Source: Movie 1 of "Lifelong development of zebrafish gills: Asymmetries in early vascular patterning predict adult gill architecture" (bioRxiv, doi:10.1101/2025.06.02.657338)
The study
The authors use live spinning-disc confocal imaging, cleared tissue and electron microscopy to describe how the blood vessels, filaments and lamellae of zebrafish gills form from embryo to adult. Each side has four gill arches, each supplied by a branchial artery. Each arch carries two rows of filaments: medial (nearer the fish's midline) and lateral (nearer the operculum, the gill cover).

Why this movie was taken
It is part of the basic description of filament formation in the dorsal region of the arches. A living, anaesthetised Tg(kdrl:mCherry) embryo, 3.5 days post-fertilization at the start, is filmed in agarose. Red is mCherry on endothelial cell membranes and outlines the vessels. White is pseudo-colour added by the authors to highlight medial filament formation; it is not a second marker. Single panel, no treatment; Z-stacks at 1 µm steps. The clock runs from 0:00 to 14:40 h over 45 frames, about 20 min per frame (the methods say 25 min). Scale bar 70 µm.

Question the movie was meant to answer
How does a medial filament vessel form in the dorsal region of a gill arch, and how does it relate to neighbouring vessels over time?

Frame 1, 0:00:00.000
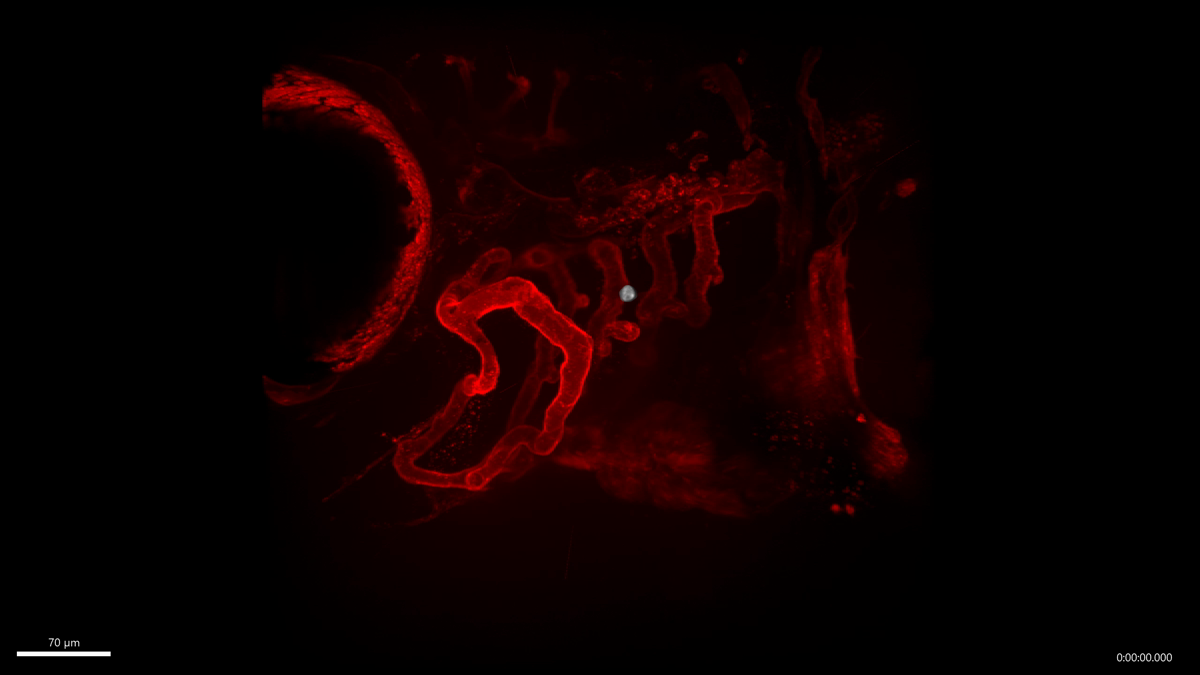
The branchial arteries of this 3.5-day embryo are already tubes, but their filament vessels are only beginning to form. In zebrafish at this age, the heart sends blood into the ventral aorta, up through the arch arteries and into the dorsal aortae. Filaments later add vascular loops to this route and, with their lamellae, exchange gas and ions. For now the skin still does most of the gas exchange (PMC4097112).

kdrl:mCherry marks endothelial membranes, so the arteries appear as bright walls around dimmer lumens. Behind the eye lies a strongly labelled, superficial looped vessel, probably of the mandibular or hyoid arch. Deeper and further back, a row of branchial arteries climbs toward a dorsal longitudinal vessel, probably the lateral dorsal aorta. Several carry short, rounded knobs, and one larger outgrowth has a looped outline, which suggests that filament vessels are starting at different times along the arches.

The authors' highlighted medial structure is a compact sphere about 10–12 µm across, the size of one or a very few endothelial cells. It already overlaps the posterior wall of one artery in projection, with no dark gap between them. That fits a bud rising from the wall, although a separate cell at another depth would look the same, and no lumen is clear. The movie asks how it becomes a vessel and whether it joins its neighbours.

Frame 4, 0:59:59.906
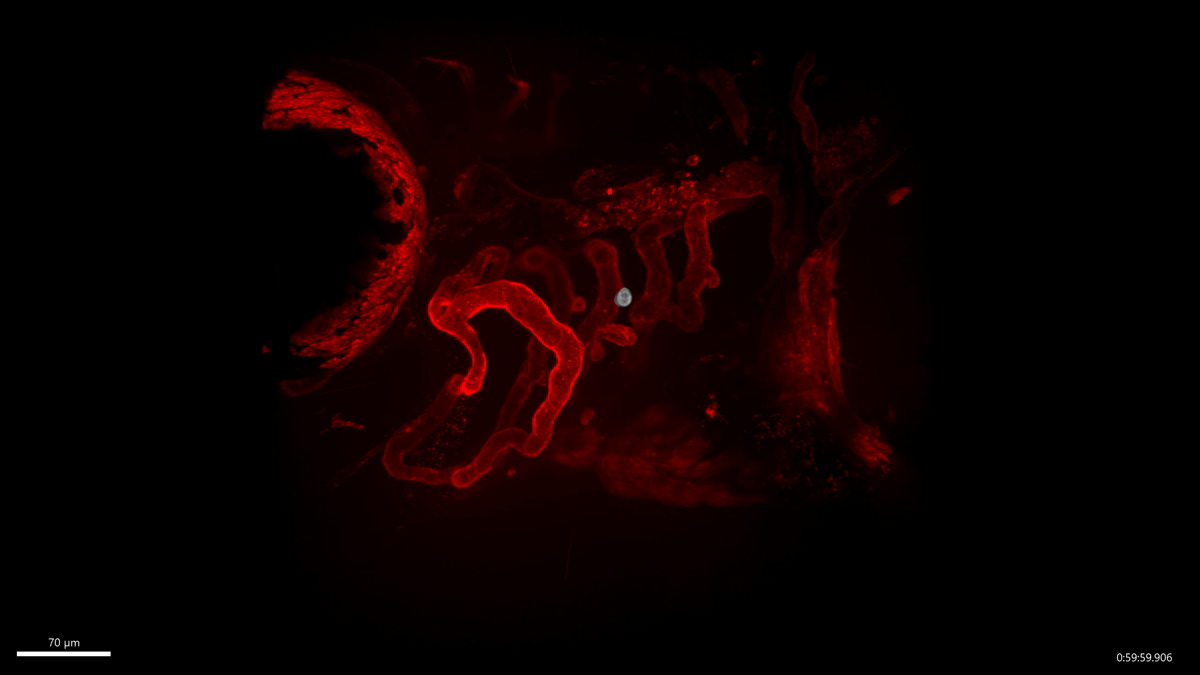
The medial structure is enlarging slowly and has not yet become a recognisable vessel. Over this hour it goes from a compact sphere to a slightly taller oval, roughly 12-14 µm across, and keeps its place beside the same artery. That stability makes a passing blood cell unlikely and fits an endothelial bud or a small cell cluster held in the arch tissue.

Its rim is now clearer around a dimmer, mottled interior. This could be an early lumen, but a membrane marker would also outline solid cells this way, so hollowing is not established. No connecting stalk is visible, although one could run along the viewing axis.

The larger outgrowth just ventral to it keeps its looped outline and looks slightly straighter, but does not reach the medial structure. The branchial arteries keep their calibre and open appearance, so any growth is local, probably through endothelial cells moving in or rearranging; the frames cannot separate these from division. The small forward shift shared by the arches is movement of the embryo, not migration.

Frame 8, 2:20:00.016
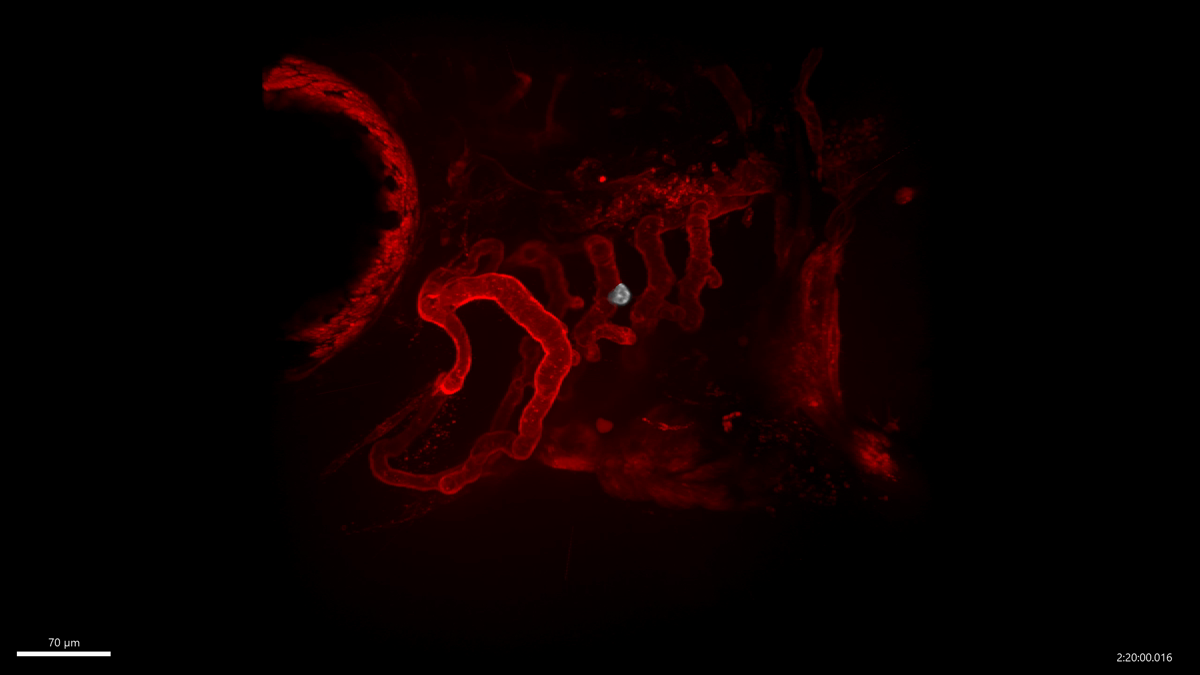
The medial structure is still growing and is starting to lose its round symmetry. It stays oval for about the first hour, then by 2:20 is broader and angular, roughly 15-16 µm across, with a dim corner pointing into the neighbouring branchial artery. This could be an endothelial cell extending along the artery or a short stalk coming into view. Its outline has overlapped the artery's wall in projection since the start, and it still stands only about 7-8 µm clear of that wall. The overlap fits a bud on the wall, but their depths may differ, so neither contact nor a shared lumen is established. The mottled interior, with bright internal borders, suggests several cells or folded membranes rather than one simple hollow sphere.

The larger outgrowth just ventral to it now reads as a bent tube running back to a rounded base near the artery, as expected for a filament vessel further along. Slight turning of the tissue could account for some of this. The knob newly visible behind the superficial looped vessel was probably uncovered as that vessel shifted forward, rather than newly sprouted.

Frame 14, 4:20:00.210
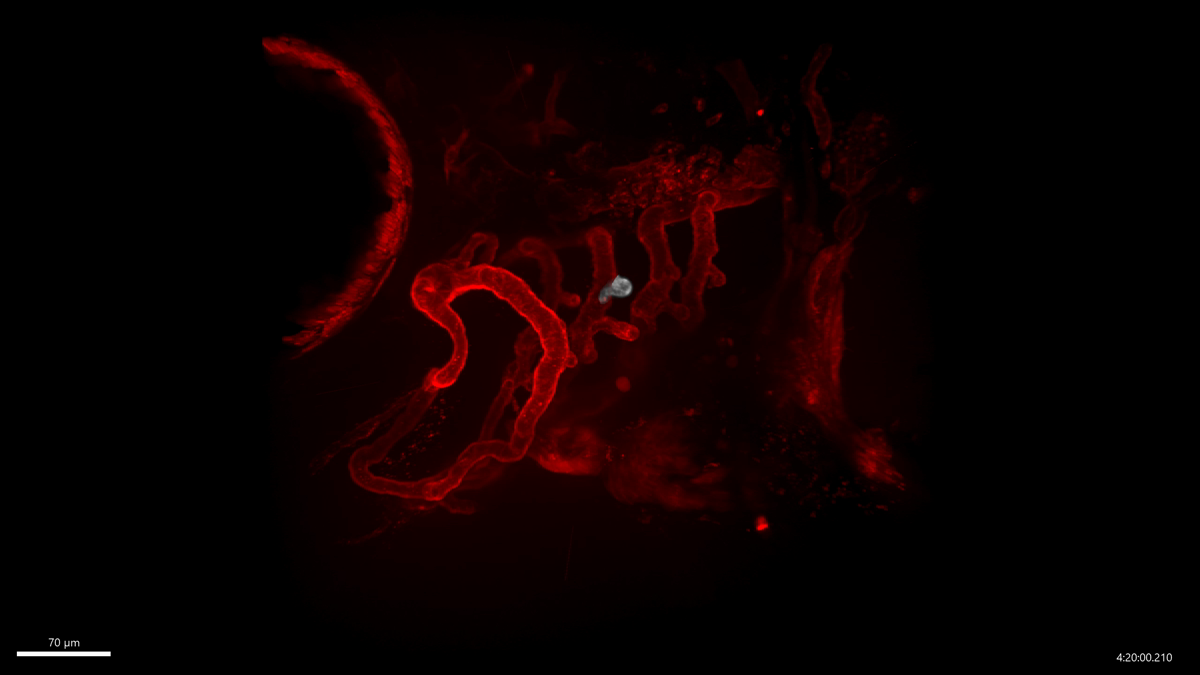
The medial structure is changing from a rounded cluster into a bud with a stalk. A short extension appears on its ventral, artery-facing side by about 2:40, lengthens until roughly 3:20, then persists with little further growth. The structure now spans about 25 µm, while its rounded head remains near 15 µm, so most of the added length is in the tail. This favours a bud attached to the vasculature over a free cell.

The tail is dimmer than the head and overlaps the artery in projection, so it probably runs deeper. It could be endothelial cells extending toward the artery, or an existing stalk exposed as the tissue turned or picked up by the authors' highlighting. Fusion and a continuous lumen remain unproven.

The ventral filament vessel lengthens little but joins its artery more visibly, giving a possible model for the medial bud. The two outgrowths remain separate, and the arteries keep their calibre.

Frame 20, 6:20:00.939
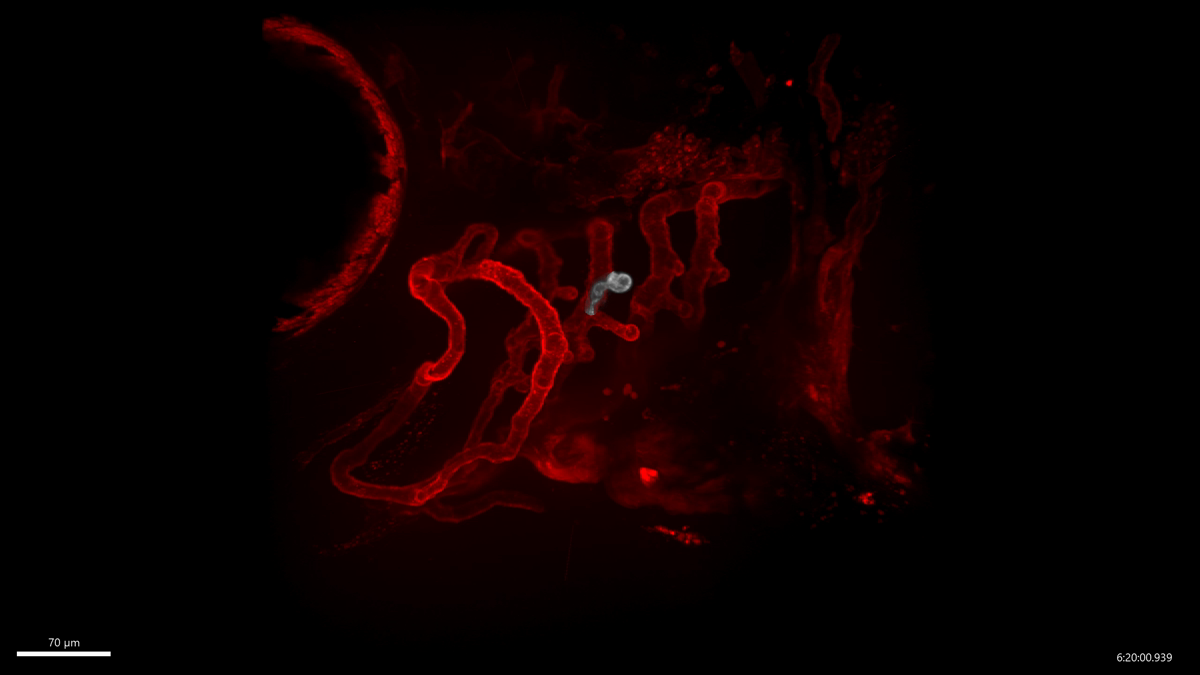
The medial bud now reads as a short, bent vessel with a rounded head outside its branchial artery and a stalk running ventrally along that artery. The head pushes slowly outward, from about 11 to 14 µm beyond the artery's wall, while staying near 15 µm across. The stalk mainly thickens until about 5:40. By 6:00 a narrow end reaches roughly 12 µm further, and by 6:20 the whole structure spans about 45 µm. Such a jump within 20 minutes is fast for endothelial sprouting, and the tissue it enters already carried artery-level mCherry, so most of it is probably the authors' highlight spreading over existing vessel.

The head has a clearer rim around a dim centre, and the stalk has brighter, uneven borders, which strengthens the case for a lumen, although flow is not visible. The stalk's far end now lies beside the base of the ventral filament vessel, so both may arise from the same stretch of artery. The ventral vessel keeps its length but shows a sharper, ring-like tip, while the arteries keep their calibre.

The next artery forward starts a bud of its own. Its posterior wall, smooth at 4:20, bears a small bump from about 5:20 that persists, so budding is not confined to the highlighted vessel.

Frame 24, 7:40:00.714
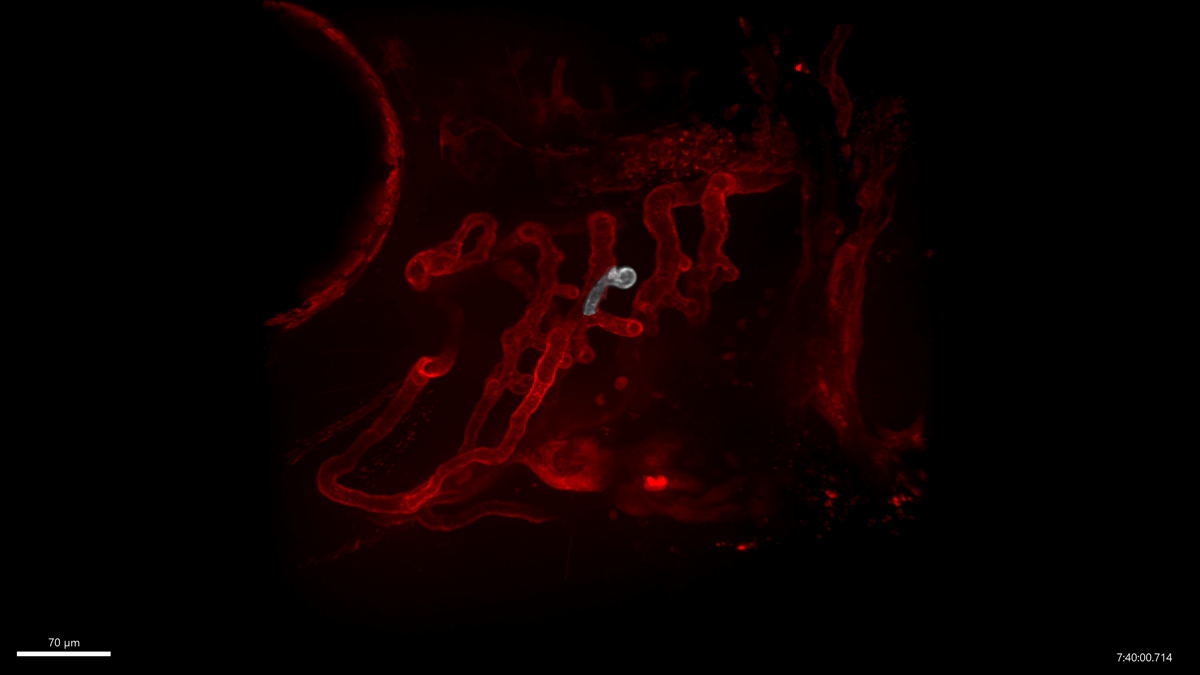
The medial filament vessel is consolidating as a tube more than it is lengthening. Its head stands about 15 µm beyond the artery's wall, barely 1 µm more than at 6:20. The narrow, uneven stalk fills out by about 7:20 and is smoother and straighter by 7:40, at roughly 10 µm wide, taking the whole structure from about 45 to just over 50 µm. Endothelial cells probably rearrange along the stalk while its lumen widens; paired borders around a dimmer core fit this, but do not show that blood enters. Because the stalk lies within the artery's outline in projection, its filling out may also reflect how much vessel the authors highlighted.

The rounded, ring-like head keeps its bend away from the artery. The stalk's far end stays beside the base of the ventral filament vessel, which lengthens slightly, but a shared junction is still unproven.

On the next artery forward, the small bump has become a rounded knob about 6-7 µm tall. The superficial loop never covered it, so it is real budding. The loop's upper part disappears abruptly between 7:20 and 7:40, most likely by leaving the imaged volume rather than regressing. Its loss uncovers deeper vessels and buds that it had hidden, which are therefore not new.

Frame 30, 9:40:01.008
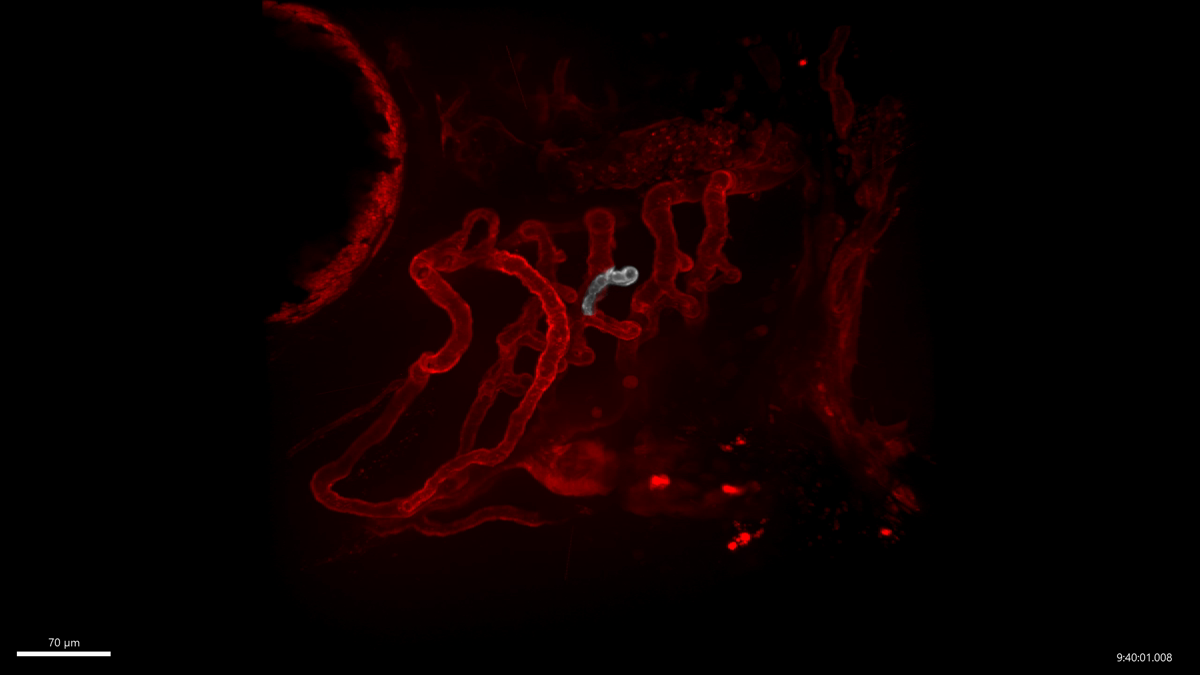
The medial filament vessel is reshaping at its tip, as its rounded head gives way to a more tubular end. The head narrows from about 17 to 14 µm, while the part outside the artery lengthens from about 15 to 19 µm and gains a distinct segment, about 12 µm wide, between the bend and the tip. Total length rises only slightly, to around 55 µm, so endothelial cells are probably rearranging from the bulb into the tube rather than being added quickly. A small turn of the vessel could also present the head differently.

The tip keeps a ring-like rim and the stalk a dimmer core, consistent with a lumen, but neither shows blood flow. The stalk's foot still meets the base of the ventral filament vessel in projection, while the two tips remain separate. The ventral vessel hardly lengthens, and the arteries keep their calibre. Dorsal to the bend, the same branchial artery now carries a low bump 2-3 µm high on its posterior wall, probably the start of another bud.

The superficial loop returns whole along its former course by 8:20. Regrowth could not be that fast, so it had indeed only left the imaged volume.

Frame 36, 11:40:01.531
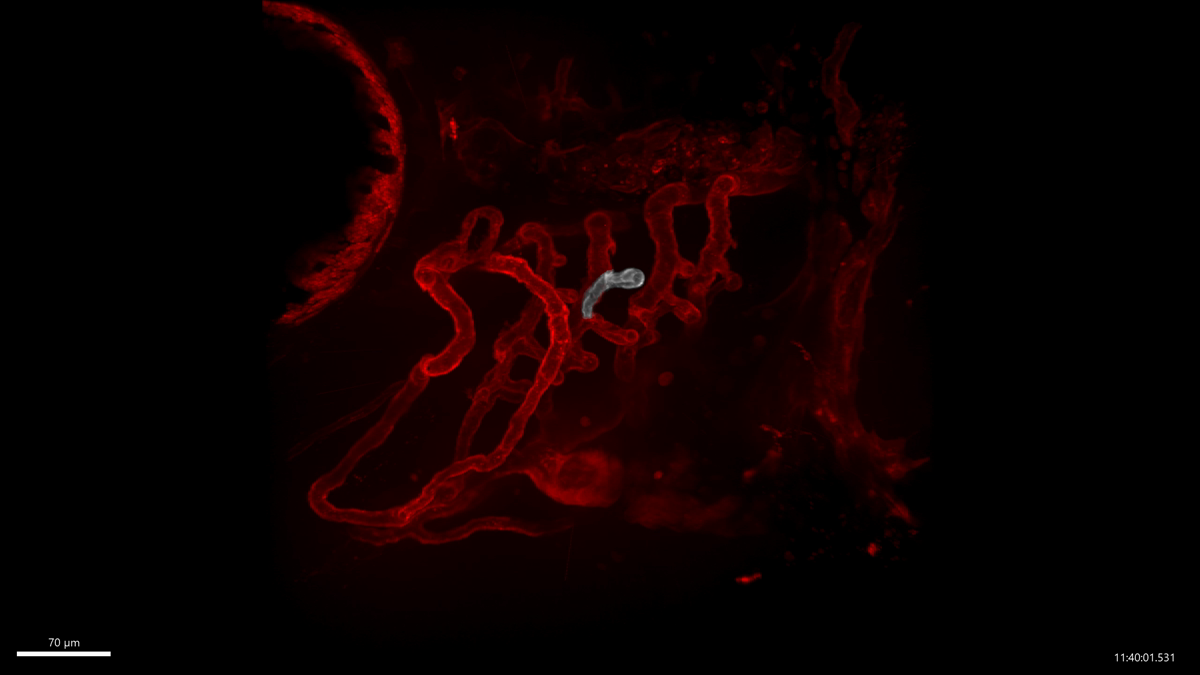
The medial filament vessel is now growing outward from its artery, faster than before. The part outside the artery's wall lengthens from about 19 to 25 µm in two hours, roughly 3 µm per hour. The tip moves 4-5 µm toward the next arch while the neighbouring arteries hold still, so this is growth rather than tissue drift. Endothelial cells are probably still spreading from the bulb into the tube, but rearrangement now goes with real elongation; the frames do not show whether division contributes.

The outer limb is not yet even: it is about 12 µm wide near the bend and 15-16 µm at its rounded tip. Its walls run more continuously around a dimmer core, and a bright line begins to form inside the limb behind the ring-like tip. It could be a border between cells or the start of an internal wall. Blood entry is still not shown.

The stalk's foot remains beside the base of the ventral filament vessel, without a resolved junction. That neighbour stays blunt-ended and hardly lengthens, and the two tips remain well apart. On the same artery dorsal to the bend, the earlier bump has risen to about 4-5 µm and curls outward, which supports a new bud.

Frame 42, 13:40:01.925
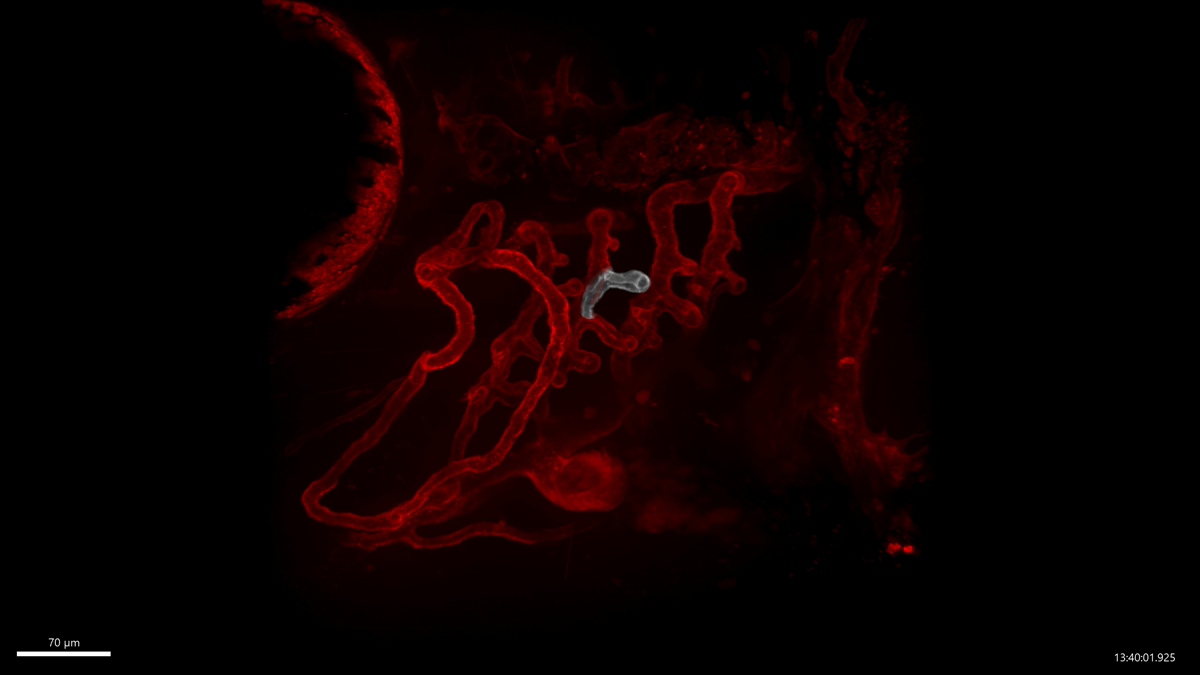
The medial filament vessel keeps growing outward and now appears to be divided lengthwise. The part outside the artery reaches about 30 µm, 5 µm more than at 11:40, while the neighbouring arches stay in place, so the growth is real. From about 12:20 a bright inner wall runs along the outer limb between its two side walls, separating two dim channels, and ends at a ring beneath the rounded tip. In the mature filament one artery carries blood out and another carries it back (PMC12927525). Two channels that meet at the tip would be an early form of that hairpin, and the ring could be its turn. A seam between endothelial cells could look similar, and no flow is seen.

The smooth curve between stalk and outer limb becomes an angular bend, and the tip stays wider, about 17 µm, than the 12 µm limb behind it. The tapered foot still meets the ventral filament vessel's base in projection, and those two tips stay apart. From about 12:40 the medial tip reaches the outline of the next arch's artery, probably passing at another depth.

On the branchial artery dorsal to the bend, the small bud rounds up from a curl into a knob about 7-8 µm tall.

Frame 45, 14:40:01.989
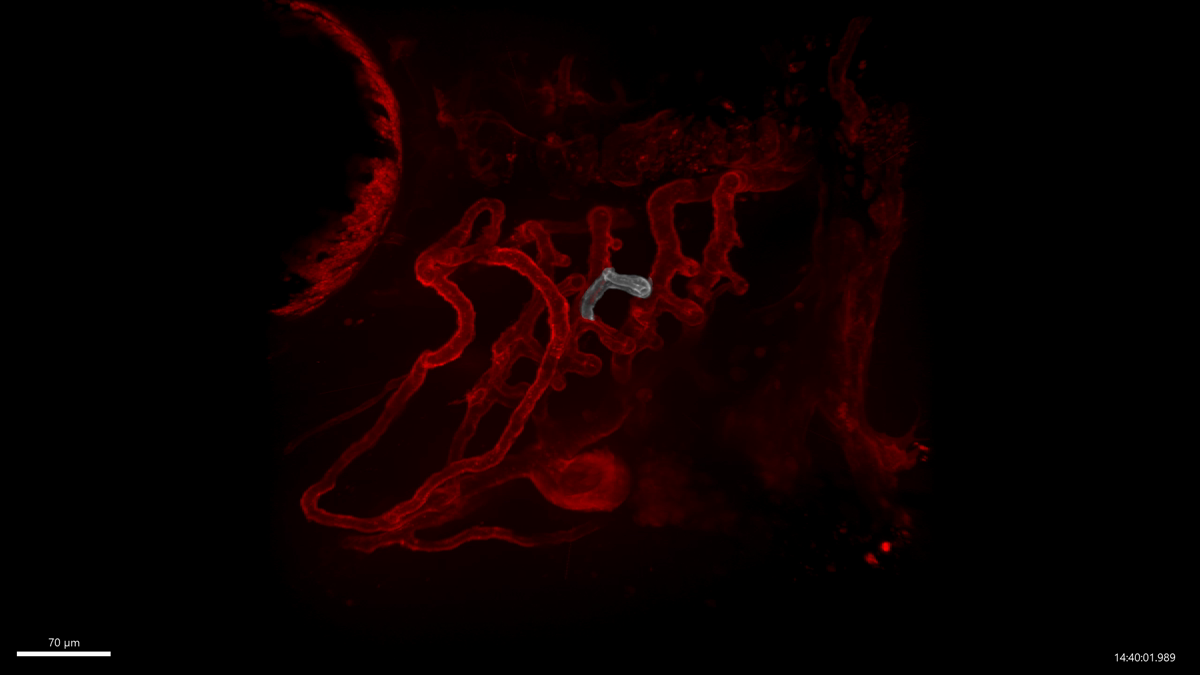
The medial filament vessel ends the movie with its outer limb still extending slightly and its inner wall reaching close to the tip. The tip advances about 2 µm, slower than in the hours before, while the neighbouring arches move less than 1 µm. The wide ring gives way by 14:20 to the inner wall running along the limb, with a small rounded end left under the tip at 14:40. The two channels beside it pass into each other around that end, as expected of a hairpin loop. A tilted tip or a line of cell junctions remains possible.

The foot is now broader and ends squarely against the base of the ventral filament vessel. That flat edge is probably where the authors' highlight stops, which favours one continuous branched vessel, though an open shared lumen is not shown. The tip overlaps the next arch's artery in projection, but nothing shows that they join.

The knob on the artery dorsal to the bend is now a hollow-looking sphere about 9 µm tall, which supports a real bud. Over 14.7 hours, a roughly 12 µm cluster became a bent vessel of about 65 µm. Its outer limb grew from about 7 to 30 µm beyond the artery, half of that after 7:40.

